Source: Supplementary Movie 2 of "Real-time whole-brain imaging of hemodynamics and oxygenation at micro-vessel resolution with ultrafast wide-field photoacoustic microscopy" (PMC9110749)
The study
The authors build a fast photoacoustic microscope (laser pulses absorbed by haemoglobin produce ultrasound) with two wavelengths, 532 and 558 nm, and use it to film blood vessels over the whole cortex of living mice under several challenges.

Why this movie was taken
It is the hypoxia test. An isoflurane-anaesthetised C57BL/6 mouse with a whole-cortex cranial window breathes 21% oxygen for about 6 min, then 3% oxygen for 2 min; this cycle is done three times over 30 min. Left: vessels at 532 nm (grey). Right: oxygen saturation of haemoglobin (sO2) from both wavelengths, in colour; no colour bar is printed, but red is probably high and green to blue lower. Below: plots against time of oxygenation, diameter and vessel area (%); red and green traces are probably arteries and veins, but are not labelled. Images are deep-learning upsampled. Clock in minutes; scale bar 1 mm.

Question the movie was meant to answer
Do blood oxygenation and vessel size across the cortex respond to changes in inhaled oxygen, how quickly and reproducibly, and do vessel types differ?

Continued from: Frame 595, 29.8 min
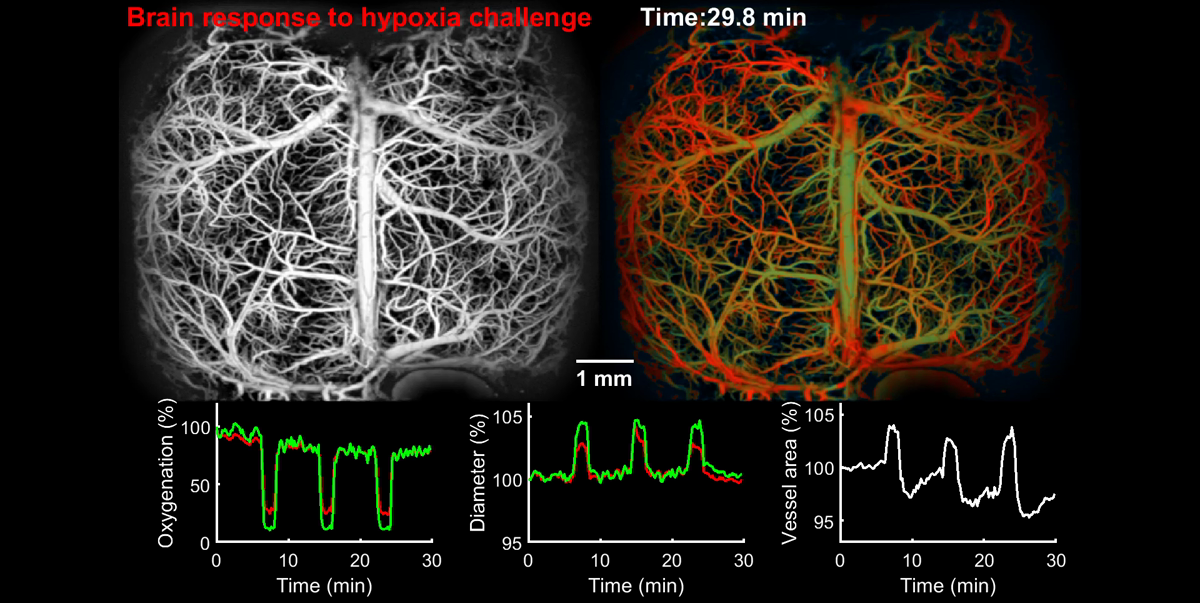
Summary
Lungs load haemoglobin with oxygen, pial arteries distribute it, capillaries release it, and veins return depleted blood to the superior sagittal sinus. At 0.1 min, slender, probably arterial branches were more saturated than the sinus and its tributaries. The 3% oxygen labels ran from 6.0, 14.1 and 22.1 min for about 2 min each. Each time saturation first rose briefly, then fell across the whole cortex, starting about 18, 18 and 6 s after the label. Large veins reached the map's floor within about 10 s and slender branches within tens of seconds; the traces levelled near 25% in probable arteries and 11% in probable veins. Vessels widened by about 3–5%, probably through smooth-muscle relaxation with some passive distension, but this could not prevent desaturation. Recovery began 12–15 s after each label went off (by 8.3, 16.3 and 24.3 min), in slender branches first and the middle of the sinus last, as blood transit predicts. Mean diameters returned close to baseline within minutes. Vessel area undershot to about 97, 96.4 and 95.3%, ending near 97.4%. The visible oxygenation trace ended near 80%, yet on the map large veins ended better saturated than at first and slender branches slightly lower.

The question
Partly. The movie clearly shows that oxygenation and calibre follow inhaled oxygen, and that the response repeats: all three cycles reach similar oxygenation floors (complete traces at 29.8 min). Most oxygen is lost or regained within tens of seconds (14.4, 22.4, 24.4 min), while diameter starts rising alongside and takes longer to settle. The traces start to fall and rise before the map does, as if averaged over time, so the map gives the better timing. Reproducibility is weaker for onset delay, arterial diameter (peaks near 103, 104 and 102.7%) and area. Veins probably desaturate and widen more (7.5, 24.3 min), and arteries recover first (8.3 min), but the traces are unlabelled and probably normalised. One animal without a constant-oxygen control cannot separate hypoxia's after-effects from drift.

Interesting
Vessel area undershoots after every challenge while mean diameter is near baseline. The faintest vessels dim by about 7% at 532 nm while bright ones change by under 1%, though the brightest are near the display limit. Fine vessels may carry fewer red cells as pressure or CO2 falls; in the same authors' nitroprusside movie, area also fell while diameter rose. The pattern is firm, the cause uncertain because weaker detection would look the same. Two-photon imaging with labelled plasma and red cells, plus blood-pressure and CO2 recording, would test it.

Saturation rises briefly in arteries and veins just before each fall (6.3, 14.2, 22.1 min), and large veins stay better saturated after the third challenge. A breath or flow change at the switch, and later greater flow or lower consumption, could explain these; sO2 drift could too. I am confident of the upswings, less so of their cause. A sham gas switch with breathing and flow recorded would test it.

Probable arteries narrow clearly before oxygen returns in the second challenge, but by no more than baseline wavering in the third. Hyperventilation lowering CO2, or falling pressure, could trigger this; it is one event and needs repeating with CO2 clamped.

The sinus's middle refills last, shrinking from both ends (third recovery, 24.4 min). Tributaries may deliver blood with different transit times, though its ends also read high at rest, and the map's colour floor may sharpen the boundary. Tracking a dye bolus or red-cell velocity through each tributary would test it.

